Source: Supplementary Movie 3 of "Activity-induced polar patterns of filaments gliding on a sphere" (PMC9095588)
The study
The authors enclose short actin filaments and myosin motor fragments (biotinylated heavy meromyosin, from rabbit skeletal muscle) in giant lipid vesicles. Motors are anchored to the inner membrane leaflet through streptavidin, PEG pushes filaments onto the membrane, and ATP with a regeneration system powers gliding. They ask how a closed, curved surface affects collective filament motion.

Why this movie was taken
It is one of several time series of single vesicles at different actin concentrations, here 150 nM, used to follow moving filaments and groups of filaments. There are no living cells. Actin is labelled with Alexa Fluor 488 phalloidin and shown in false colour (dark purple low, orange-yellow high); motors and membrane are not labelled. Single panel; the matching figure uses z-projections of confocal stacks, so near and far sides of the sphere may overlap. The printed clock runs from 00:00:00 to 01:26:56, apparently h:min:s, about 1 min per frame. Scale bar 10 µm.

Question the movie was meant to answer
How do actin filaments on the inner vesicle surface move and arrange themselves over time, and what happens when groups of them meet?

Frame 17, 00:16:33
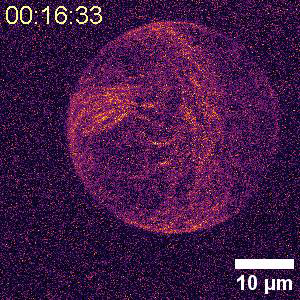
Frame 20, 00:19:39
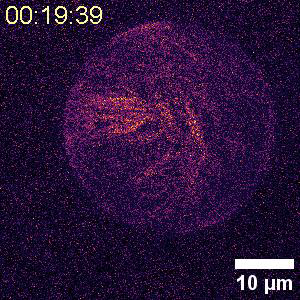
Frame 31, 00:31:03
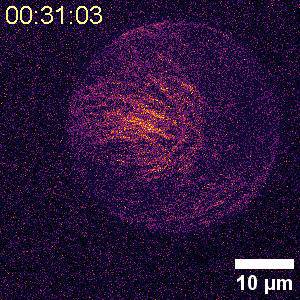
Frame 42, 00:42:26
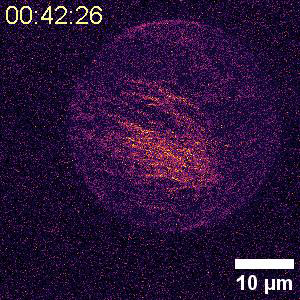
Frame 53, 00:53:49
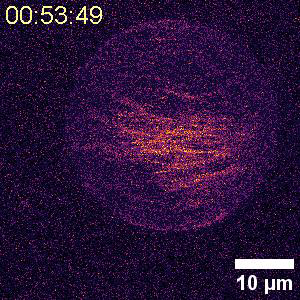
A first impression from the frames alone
The +1/2 defect may leave through an actin-poor gap instead of simply healing. Seen: at 00:31–00:34 arcs cap the fan tip on both sides, with a dim crescent between tip and arcs. By 00:37–00:39 the lower arcs have lined up with the core while upper arcs still curve; at 00:41:24 a dark gap separates the core from a detached upper arm, and it fills by 00:44:30. Established: in a continuous orientation field on a closed surface a half-charge defect cannot vanish alone. It must meet an opposite defect or move into a region without order. Inference: the dark gap could be the enlarged, actin-depleted core or exit path of the defect, so merging would happen by asymmetric unzipping (lower side first) and expulsion of the defect into empty membrane. The notes treat the gap only as a split in the stream.

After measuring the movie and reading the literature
Defect sits at stream front, not in gap
In one merging event inside one vesicle, the comet-shaped flaw between two streams of gliding actin filaments moved to the leading edge of the advancing stream; the dark gap beside the stream, suspected as its way out, carried no sign of the flaw, and when or how the flaw ended could not be measured.

This rests on one merging event in one vesicle, seen in a z-projection. Two tests the claim needs did not settle it: the two hemispheres cannot be separated, and the moment the defect ends could not be measured.

From about frame 25, one actin stream forms a fan whose tip points right while the other bends around it as arcs. Loops around the tip wind by half a turn in 72-100% of positions in each of frames 25-37, so the +1/2 defect the authors mark in Fig. 3b is in the pixels.

The first reader suggested that it leaves through the dark gap between the merged core and a thin upper arm. The gap and arm are real. But small and middle loops around the gap show zero winding in 92-100% of positions in 10 of 10 frames (37-46), and in 78-100% of pixel resamplings over 8 frames, the weakest being frame 40. The gap is about twice as bright as empty membrane. This meets the reader's own refutation test: it is a parting between roughly parallel filament groups, and it ends partly because the arm fades.

Where does the defect go? The front edge of the stream stays nearly still over frames 30-39, while the tip closes on it unevenly, from 49 pixels at frame 27 to 3 at frame 38. The edge then advances at about 12 nm/s. I infer that the charge becomes undefined at this free margin, so that no partner is needed.

Several measurements speak against a stronger story. I first took the cap to thin to bare membrane, because density ahead of the tip fell from 36-37 to 15. In fixed regions the fall is slight, and just ahead of the edge there is none; the tip had mostly moved to the edge. The +1/2 is still found at frames 40-41, and a weak excess travels with the edge to frame 48. A -1/2 in the dim region cannot be excluded, as noise alone yields half-charges there.

In Movie 4, where streams jam, a +1/2 is found near the tip in 39 of 40 frames with actin ahead well above empty membrane. Movie 8 shows a lasting dark crescent under a dense cap. These are contrasts, not repeats.

The paper already reports that the transient defect dissolves on merging and that partial-coverage states escape the charge rule, and Fig. 3i draws a separate group beside the merged core. What remains is a rejected gap hypothesis and a tentative path to the front.

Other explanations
1) Expulsion through the dark band (first reader). For: band and arm are real; one frame (f40) is less clean (78% zero). Against: zero winding in 10 of 10 frames by jitter and 8 of 8 by resampling, while the same code finds +1/2 at the tip; band density about twice empty membrane; the track runs forward and down, away from the band. About 5%.
2) Annihilation with a -1/2. For: -1/2 detections come and go in the dim area to the right, one lies close to the tip in single frame 37, and small loops ahead of the edge give 27% -1/2 at f41. Against: noise alone gives similar rates for larger loops (27%); none is trackable. Not excluded. About 20%.
3) Overlay of two hemispheres mimicking winding. For: z-projection, no hemisphere view of this vesicle found. Against: arcs bend continuously into the core at f35-38, and the authors, who held the stacks, mark a +1/2 here. About 15%.
4) The defect does not end in the window but is carried forward with the front. For: +1/2 excess in the moving box to f48. Against: late fan arcs are no longer visible. About 10%.

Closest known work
PMC9095588 (source, opened): nearest. Same event, transient +1/2 that dissolves, low-coverage states free of the charge rule. Left as new: only a measured zero winding in the side gap and the tip reaching the front edge, for one event.
PMC9894751 (opened): +1/2 defects of a passive actin nematic funnel and sort gliding microtubules; the defects there are stable and do not end.
PMC9929493 (opened): theory of defects at an activity interface, which slow and can tunnel through; continuous film, not bare membrane.
PMC7749307 (opened): dense ordered patterns in a dilute disordered background; no defect exit in the passages read.
PMC9637202 (abstract only) and PMC5121334 (abstract only): defects at walls, and four persistent +1/2 on a fully covered shell.
The planar-membrane precursor (ref. 17 of the source) was not found in the library and is unchecked.

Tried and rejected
My first reading, that the cap thins to bare-membrane level before the defect is lost, was dropped: fixed-region and edge-relative densities do not show it. Dating the loss to f41-44 with a fixed loop was dropped because the edge moves past the loop. An earlier edge measure scaled to the core's brightness moved with core intensity; replaced by a fixed threshold. Single-frame director fields give many spurious half-charges. Bounding-box vesicle fit replaced by an edge fit. Extrapolated tip positions after f41 not used. The front-box scan is a weak test: even when the tip defect is clear it reaches only 30-83%. Hemisphere separation is impossible here.

